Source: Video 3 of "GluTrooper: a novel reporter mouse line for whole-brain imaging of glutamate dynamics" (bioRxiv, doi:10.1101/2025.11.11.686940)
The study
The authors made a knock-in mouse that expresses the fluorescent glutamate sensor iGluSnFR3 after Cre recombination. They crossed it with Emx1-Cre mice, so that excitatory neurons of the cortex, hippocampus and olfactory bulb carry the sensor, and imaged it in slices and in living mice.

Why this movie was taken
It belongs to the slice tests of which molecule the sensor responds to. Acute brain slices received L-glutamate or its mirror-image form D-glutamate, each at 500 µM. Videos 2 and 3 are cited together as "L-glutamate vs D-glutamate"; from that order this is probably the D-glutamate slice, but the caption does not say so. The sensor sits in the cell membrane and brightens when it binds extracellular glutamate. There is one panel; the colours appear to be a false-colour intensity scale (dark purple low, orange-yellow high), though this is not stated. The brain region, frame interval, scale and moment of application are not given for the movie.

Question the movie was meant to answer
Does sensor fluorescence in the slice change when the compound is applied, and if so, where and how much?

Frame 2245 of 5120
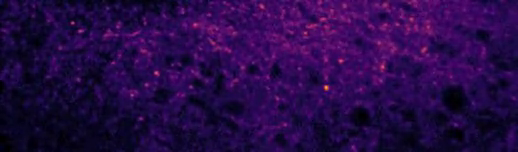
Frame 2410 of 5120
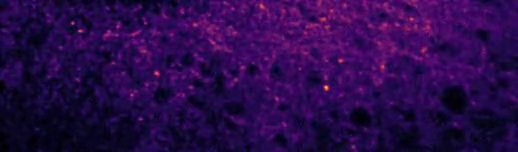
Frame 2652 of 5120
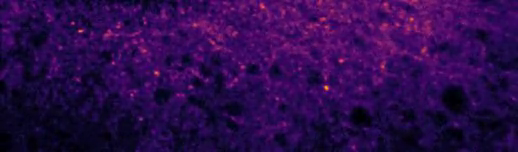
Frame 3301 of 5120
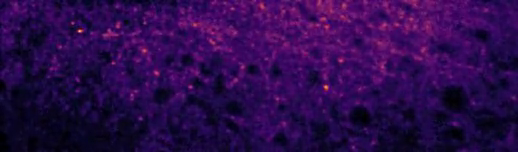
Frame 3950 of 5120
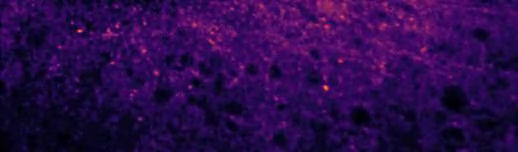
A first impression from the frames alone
The largest burst is preceded by a slow local build-up. The notes record a slight gain over about 30 frames, then a flare to more than four times local level at frame 3349. It covers a patch as wide as the largest gap, mostly fades nine frames later and is near baseline within about 30 frames. Frame 3362 still shows a faint local glow there. A ramp before a flare suggests a threshold process: small leak or repeated release that recruits neighbouring synapses or glia, or a damaged process that finally ruptures. These mechanisms are inference.

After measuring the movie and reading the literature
Faint glutamate glow precedes a large burst
In one mouse brain slice the largest local burst of glutamate-sensor light grew out of a small glow that had brightened at the same spot for roughly three seconds; only a few of the many bursts measured do this, and the paper's own figure plots a similar stepped build-up in another slice without commenting on it.

What could not be tested comes first. Only every ninth frame was available, so a smooth ramp and three small events look alike. No drug, calcium or electrical record exists. The one statistical test of a trigger that could be run, precursors against after-events in Video 1, came out against it: 3 versus 3 of 61 bursts.

The build-up itself is real. At one spot near the upper edge the signal is flat at frame 3313, then 10.5, 15.5 and 25.7 units above baseline at 3322, 3331 and 3340, before 174 at 3349. These are 7, 10 and 17 noise SD, a run met 4 times in 170,100 at random sites. A control patch stays still. The flare brightens its centre 4.3-fold, falls to 24 units nine frames later and is close to baseline by 3376-3385. The centre stays in place while half-maximum area goes from 213 to 446 px. That rules out a passing object.

The ramp is rare. Of 9 strong bursts in this movie it is the only one with a clear ramp. Five others are measured well enough to exclude a ramp of this relative size; two are noisy and one was not averaged.

Video 1, an untreated slice sampled three times finer, has 68 strong bursts. Three show a compact core that widens abruptly: half-maximum area goes from about 71 to 330 px at 1252, from about 77 to 474 px at 1693, and from about 79 to 366 px at 1339. A continuous foot precedes only 2 of 65 bursts and follows up to 8 of 65, as ordinary decay would. So D-glutamate is not required, and a two-stage burst is a minority form. Whether the first stage triggers the second, and whether neurons or glia release the glutamate, is untested; unlinked releases at one active site remain the main rival. Rupture of a damaged process is unlikely at the Video 1 site that fires repeatedly but is not excluded for this burst.

The source text mentions only spontaneous fluctuations of neuropil patches. Yet Fig. 2B, ROI 1, plots a shoulder and a small spike before its tallest peak, probably the Video 1 site I measured. The paper therefore shows the kind of event without remarking on it. The nearest separate paper opened, PMC6157837, reports regenerative glutamate transients that are synchronous over the imaged area, not local. What is left as new is this event and the core-then-wider geometry.

Conclusion: observation confirmed; threshold interpretation only partly supported.

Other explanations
1. Unlinked releases clustering at an active site (0.5). For: near-equal before and after counts in Video 1; 9-frame sampling here. Against: the core passes without a gap into the widening at 1255 and 1693.
2. Damaged process that leaks then ruptures (0.15). For: acute slice; this site fires once above 6 SD. Against: the Video 1 site near (222,51) fires around 313, 1339 and 1693; texture here recovers (correlation with baseline 0.41 at peak, 0.91 at 3367). Not excluded for this burst.
3. Object crossing or focus change (0.03). Against: stationary centre, quiet control patch.
4. Temporal filter or compression pre-echo (0.03). Against: five other bursts measured to within 1.7 % lack it; keyframes fall about every 250 frames.
5. D-glutamate effect (0.05). Against: same pattern in 3 bursts of the untreated slice. One slice each, so not a rate comparison.
6. Neuron or astrocyte source: cannot tell; the sensor sits on neurons but detects glutamate from either.

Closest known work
Nearest: source preprint Fig. 2B ROI 1 (opened): same sensor, a stepped build-up before a flare in another slice. Left as new: this event, the measured core-then-wider geometry, and its rarity.
PMC6157837 (opened, passages): nearest separate paper; regenerative 'glutamate-induced glutamate release' in Rett-model hippocampal slices. Same: spontaneous transients, proposed regenerative mechanism. Differs: synchronous over the imaged area and locked to neuronal bursts, not a local patch.
PMC10550825 (opened, passages): subsecond astrocyte glutamate hotspots. Differs: mostly evoked; no ramp in the passages read.
PMC5114608 (opened, passages): unsynchronised local glutamate fluctuations near amyloid plaques. Differs: disease model; no ramp in the passages read.
PMC11988557 (opened, word search only): no mention of plumes.
PMC10250197 (title and abstract only): the iGluSnFR3 paper.
Glutamate plumes in migraine-model mice: recalled from memory, not readable here; a lead only.

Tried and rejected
Ramp as a general feature of large bursts: rejected (1 of 9 here, 2 of 65 in Video 1). Precursor excess over after-events: not found (3 vs 3 of 61; 2 vs 8 of 65 feet and 5 vs 10 of 60 compact signals). Object crossing, noise and pre-echo: rejected. Earlier activity at this site: none above 6 SD. A fixed-threshold area measure in Video 1 confounds brightness with size, so it was replaced by half-maximum area. Not possible: full-rate kymograph, blockers, calcium imaging.

